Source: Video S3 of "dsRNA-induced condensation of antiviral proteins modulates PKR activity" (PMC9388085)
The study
The authors transfect human A549 cells with poly(I:C), a synthetic double-stranded RNA, and follow where the dsRNA sensor kinase PKR goes in the cell, and how this relates to PKR activation and the shut-off of translation.

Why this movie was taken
It belongs to a set of live-cell movies comparing PKR with G3BP1, a stress granule marker, in single cells. The file has no descriptive caption. From the text and file order, the cells are most likely PKR/RNase L double-knockout A549 cells stably expressing mApple-PKR (most likely magenta) and GFP-G3BP1 (most likely green), transfected with 500 ng/mL poly(I:C). Single panel, merged channels. The printed clock runs from 35.0 to 57.5 min, probably time after transfection; 10 frames, so about 2.5 min apart. A white scale bar is shown without a printed length (10 µm in the related figures; not confirmed here).

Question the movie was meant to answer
After dsRNA is delivered, does the distribution of either protein change, and if so when and where in the cell, relative to the other?

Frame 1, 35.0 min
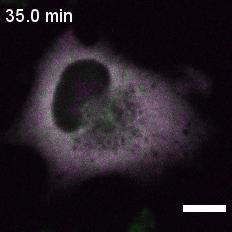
This A549 lung epithelial cell most likely carries mApple-PKR in place of its own PKR, plus GFP-G3BP1, and lacks RNase L, so viral-type RNA cannot trigger widespread mRNA decay through that enzyme. PKR is a soluble kinase that stays largely inactive as a monomer. From other work, two or more PKR molecules binding along one dsRNA dimerise, autophosphorylate and then phosphorylate eIF2α, which blocks translation initiation. Ribosomes then run off their mRNAs, and G3BP1 binds the exposed RNA and condenses it into stress granules. Poly(I:C) supplies the dsRNA, so the movie asks whether PKR gathers somewhere of its own, and whether this precedes G3BP1 assembly or coincides with it.

At 35 min the cell still looks unassembled: both proteins are dispersed through the cytoplasm and largely overlap, with no distinct bright PKR foci or G3BP1 granules. Both are largely kept out of the indented nucleus. Small dark gaps beside its concave face are probably vesicles and other organelles, perhaps Golgi and endosomes, that displace the soluble proteins. Either little poly(I:C) has reached the cytosol, as it probably must first escape endosomes, or PKR is already binding it in complexes too small to resolve; diffuse PKR does not prove inactive PKR.

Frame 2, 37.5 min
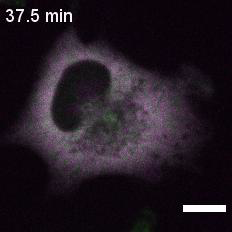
Neither protein has visibly assembled by 37.5 min: PKR and G3BP1 remain dispersed and overlapping through the cytoplasm, without distinct foci of either. If PKR is already binding poly(I:C), the complexes are still too small or too few to stand out from the soluble pool. The lack of G3BP1 granules likewise suggests that eIF2α phosphorylation has not yet freed enough mRNA from ribosomes to drive condensation, although it cannot rule out an early fall in translation.

In the organelle-rich hollow beside the nucleus, a hazy patch has slightly more G3BP1-channel signal relative to PKR. It was already faintly present at 35 min and has no sharp edge, so it is more likely autofluorescence from lysosomes or uneven exclusion by organelles than a nascent stress granule. Faint PKR signal inside the nucleus also persists in both frames, perhaps in nucleoli, where PKR has been reported in other work.

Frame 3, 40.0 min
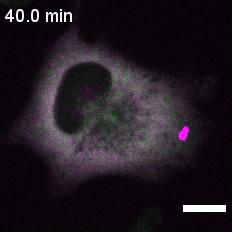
PKR has abruptly concentrated at one site: a compact, two-lobed PKR cluster, about 3.3 by 1.9 µm if the bar is 10 µm, now sits in the thin peripheral cytoplasm, far from the nucleus, where PKR was diffuse 2.5 minutes earlier. Such speed fits capture of existing, diffusing PKR better than new synthesis. Probably an endosome carrying poly(I:C) ruptured here, exposing many long dsRNAs at once; each can bind several PKR molecules, and bridging between RNAs could build such an assembly. In other work, PKR and dsRNA concentrate together in dsRNA-induced foci (PMC11234502). Crowding on dsRNA should favour PKR dimerisation and autophosphorylation, but the cluster itself does not report kinase activity.

G3BP1 shows no matching enrichment and no granules elsewhere, so this PKR assembly precedes visible stress granules and does not look like one. The PKR-to-G3BP1 ratio has dropped by about 13% within roughly 6 µm of the cluster, progressively less farther away, and only about 2% on the opposite side of the cell. This gradient suggests that the cluster draws down the nearby soluble pool, although part of the drop comes from slightly more G3BP1 signal there. A preformed aggregate or fluorescent transfection particle drifting into focus remains possible, but would not by itself explain the local loss.

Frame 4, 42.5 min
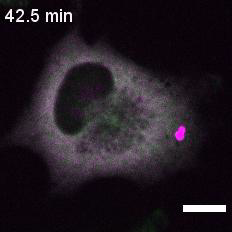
The PKR assembly holds together as one body. It keeps its two-lobed form and nearly the same size 2.5 minutes after appearing, so most of its visible growth was over by 40 min and a brief pass through focus is less likely. Its signal is saturated, though, so PKR could still be loading onto the dsRNA unseen. The cluster has shifted slightly inward while the nucleus has not moved with it. It is probably carried by cytoplasmic flow, or still attached to remnants of the endosome that delivered the RNA.

Diffuse PKR remains plentiful, but its depletion around the cluster persists and deepens a little: the PKR-to-G3BP1 ratio there is now about 17% below its 37.5-min level, against about 3% on the far side of the cell. A lasting deficit centred on the cluster favours continued capture of soluble PKR over an inert particle, without showing that the bound PKR is active.

G3BP1 still forms no granules, either on the cluster or elsewhere. If PKR is active there, phosphorylated eIF2α would have to spread and ribosomes run off their mRNAs before granules condense, so a delay is expected.

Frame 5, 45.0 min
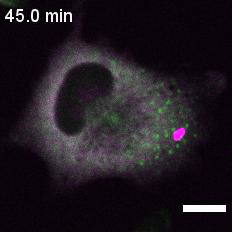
The cell has begun assembling stress granules, on the side holding the PKR cluster. G3BP1, smooth at 42.5 min, now forms a couple of dozen small puncta around the cluster and into the nearby cytoplasm, while the far side of the nucleus has almost none. This lag, between 2.5 and 7.5 minutes after the cluster appeared, leaves time for eIF2α phosphorylation and ribosome run-off. The polarity suggests that PKR is active at or near the cluster, with phosphorylated eIF2α crossing the condensation threshold there first. Other cells filmed in this study also begin their granules on the side of their first PKR cluster. The route is less certain: in another cell line, phosphorylated PKR is enriched in such clusters but eIF2α is excluded from them (PMC9086502), so the kinase may act at their edge or after leaving. Thin peripheral cytoplasm might also favour or reveal granules, but the opposite edge lacks them.

The puncta show no clear PKR enrichment and sit beside the cluster, so these are separate assemblies, although PKR's saturated signal could mask some G3BP1 inside it. The cluster's two lobes now form one oval, through either coalescence or rotation. Diffuse PKR fell by about 10% around the cluster in this interval but barely changed on the far side, which favours continued local capture onto dsRNA over an inert particle.

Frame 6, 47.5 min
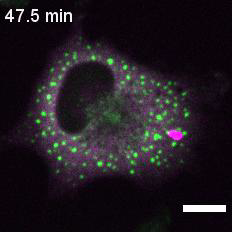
Stress granule assembly has swept through the whole cytoplasm. G3BP1 granules now surround the nucleus, including the far side that had almost none at 45 min, and those near the PKR cluster are larger and brighter. The G3BP1 haze between them has dimmed, so granules are growing by recruiting the soluble pool. Only one PKR cluster is in view, so a single site may suffice for a cell-wide response, although clusters outside this focal plane could add to it. Phosphorylated eIF2α, which inhibits its exchange factor eIF2B, could diffuse across the cell within minutes. Active PKR leaving the cluster, or smaller unresolved PKR–dsRNA complexes elsewhere, could also contribute.

The cluster has turned and now has granules touching its edge, but the two assemblies do not merge. Most granules lack clear PKR enrichment; a few paler ones may contain some. The organelle-rich hollow stays nearly granule-free and its hazy patch has not sharpened, supporting a non-granule origin. With diffuse G3BP1 falling, the PKR-to-G3BP1 ratio can no longer gauge PKR depletion, but diffuse PKR itself has dropped slightly further.

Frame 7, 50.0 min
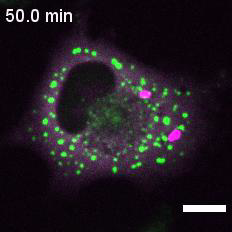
The cell has built a second PKR assembly, again within one 2.5-minute interval, in cytoplasm between the nucleus and the first cluster where PKR was diffuse at 47.5 min. The first cluster has turned but not shrunk, so the new one is probably not a fragment of it. A second endosome releasing poly(I:C) would explain this, with enough soluble PKR left to coat it, although arrival from another focal plane remains possible. This PKR gathered among existing G3BP1 granules, so each cluster seems to follow its own local dsRNA rather than the state of the stress granules. The cell-wide granule response preceded it, so this cluster did not visibly start that response.

The stress granules are coarsening: they are fewer and larger, and several form touching pairs or dumbbells, as expected for liquid-like condensates fusing while still recruiting G3BP1. Granules abut the first PKR cluster without mixing. The second is less cleanly separate: G3BP1-channel signal over it is about twice that over the first, so some G3BP1 may have been trapped as PKR gathered among granules, or a granule may lie above or below it.

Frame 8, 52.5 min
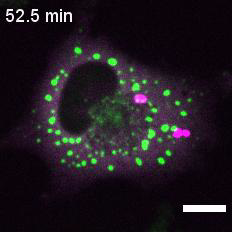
The stress granules continue to fuse and relax into rounder bodies, as liquid-like condensates do. The touching pair on the nucleus's far side has become one compact granule, and around the PKR clusters many small granules have given way to fewer large ones. Their number fell by about a fifth while their total area barely changed, so coarsening now outpaces new assembly and the supply of free mRNA and G3BP1 is probably levelling off; translation initiation probably remains blocked.

The first PKR cluster again shows two distinct lobes, with centres about 25–30% farther apart than at 40 min. The lobes may never have fused and rotation hid one of them at 45 min, or they may be starting to separate. Lobes staying apart while nearby granules merge would fit PKR crosslinked on long dsRNA, more solid than a stress granule. Yet in another cell line PKR clusters merge and segregate within minutes, and bleached clusters recover only about half their signal (PMC9086502), so a partly mobile body is equally possible.

The second cluster persists and covers about 30% more area, so it was not a brief pass through focus; it is either still gathering PKR or moving further into the plane. Pale overlap where a granule touches the first cluster is limited to their contact, so it probably reflects optical overlap rather than mixing.

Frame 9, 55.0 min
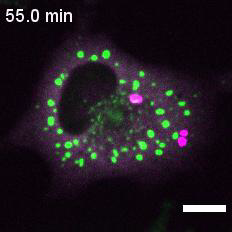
The first PKR assembly tumbles as a unit. Its larger and smaller lobes have turned by roughly a right angle, yet remain joined, unequal and equally spaced. This makes steady separation during this interval unlikely and keeps rotation as a possible reason they looked like one oval at 45 min. Lobes that touch without rounding up fit a crosslinked PKR–dsRNA network, though they could also be two aggregates stuck together. The pale overlap with the neighbouring granule has gone as the two shifted, so it probably was optical.

The second cluster persists and has drifted slightly toward the nucleus. It still carries far more G3BP1-channel signal than the first, as it has since it appeared. Bleed-through from PKR is unlikely, because the first cluster is equally saturated and shows no such signal. G3BP1 could have been trapped as PKR gathered among granules, or a granule could lie above or below it; complete exclusion is therefore less certain here.

Stress granules continue to coarsen: the beaded row beside the nucleus's narrower lobe now has fewer, larger bodies. Their persistence suggests translation initiation is still suppressed.

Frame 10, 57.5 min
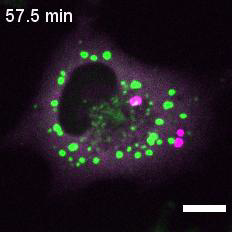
The stress granules keep fusing, while the PKR assemblies stay largely apart from them. Two large granules between the nucleus and the first PKR cluster appear to have met and are caught mid-fusion as one lobed body, and neighbouring pairs beside the nucleus's narrower lobe have become single, rounder granules. With little sign of dissolution, translation initiation is probably still blocked.

The first cluster's lobes, joined at 55 min, now show a thin gap, and their centres have moved from about 1.9 to 2.4 µm apart if the bar is 10 µm. They are probably two loosely tethered PKR–dsRNA bodies rather than one rigid network, although tilt could also expose a gap. Neither has fused with the granule beside it.

In the second cluster, the pale overlap has brightened into a compact spot at one edge, with fainter G3BP1-channel signal over the rest. A small granule docked against or overlapping the cluster explains the spot; the fainter part leaves room for some trapped G3BP1.

In this cell, then, PKR assembled first and visible granules followed within 7.5 minutes, as largely separate structures. Diffuse cytoplasmic PKR is now about a quarter below its 37.5-min level while the faint nuclear signal has not fallen, which fits capture by clusters better than bleaching; kinase activity itself was not measured.

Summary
PKR is a soluble kinase that, from other work, dimerises on dsRNA, autophosphorylates and phosphorylates eIF2α. Translation initiation then stops, ribosomes run off, and G3BP1 condenses with the freed mRNA into stress granules. In this cell, PKR and G3BP1 were both diffuse in the cytoplasm at 35.0 and 37.5 min. By 40.0 min PKR had concentrated into one compact peripheral cluster, probably on poly(I:C) released from an endosome, and the cytoplasm around it lost PKR relative to G3BP1 while the far side hardly changed. G3BP1 stayed smooth until 42.5 min, then formed small granules at 45.0 min, first on the cluster's side, and throughout most of the cytoplasm by 47.5 min. This order fits PKR activation at or near the cluster followed by spread of phosphorylated eIF2α, but neither was measured. A second PKR cluster appeared at 50.0 min among existing granules. Through 57.5 min the granules became fewer and larger, apparently by fusing, while soluble G3BP1 fell. Both PKR assemblies persisted beside them, and diffuse PKR fell by about a quarter from its 37.5-min level.

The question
Yes, both proteins redistribute, at different times and into different structures. PKR gathers first, in the peripheral cytoplasm (diffuse at 37.5, clustered at 40.0 min). G3BP1 granules follow at 45.0 min, 2.5 to 7.5 minutes later given the frame spacing, and are cell-wide by 47.5 min. The second PKR cluster, nearer the nucleus, appears at 50.0 min, after the granules. The first cluster touches granules without merging (47.5 to 57.5 min); the second carries some G3BP1-channel signal from its first appearance, which may be an overlapping granule or trapped G3BP1. Other movies of this study show the same order, with a lag that varies from about 2.5 to 12.5 minutes between cells. The movie answers timing and place clearly for this one cell, but only partly overall: saturated PKR signal could hide G3BP1 inside clusters, a cluster could enter from another focal plane, and dsRNA, kinase activity and translation are not shown.

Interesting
Granules began near the first PKR cluster and reached the far side of the nucleus within 2.5 minutes. Five cells in four other movies of the study also start granules on the side of their first cluster, some spreading more slowly, so confidence in the polarity is good. A spreading front of phosphorylated eIF2α would explain it, but whether clusters promote or buffer PKR signalling is disputed: other work finds phosphorylated PKR in them while eIF2α is excluded (PMC9086502), and a review contrasts the two views (PMC11234502). Faster volumetric imaging with labelled poly(I:C) and a PKR inhibitor would test it.

The first PKR cluster's two lobes turned together, then moved apart and showed a gap by 57.5 min, while neighbouring granules fused. PKR on dsRNA may be more solid than a stress granule, or the lobes may be separate bodies loosely tethered. In another cell line PKR clusters merge and segregate, and recover only about half their signal after bleaching (PMC9086502), so they are partly mobile. Confidence is low to moderate; compare recovery and fusion of both structures in the same cell.

The organelle-rich hollow beside the nucleus lacked clear granules at 47.5 min, but held several faint, small G3BP1-channel puncta by 57.5 min. Crowding organelles may delay granules or keep them small, or the puncta may be autofluorescent lysosomes. Confidence is low; image untagged cells, and co-stain lysosomes, Golgi and a second granule marker.

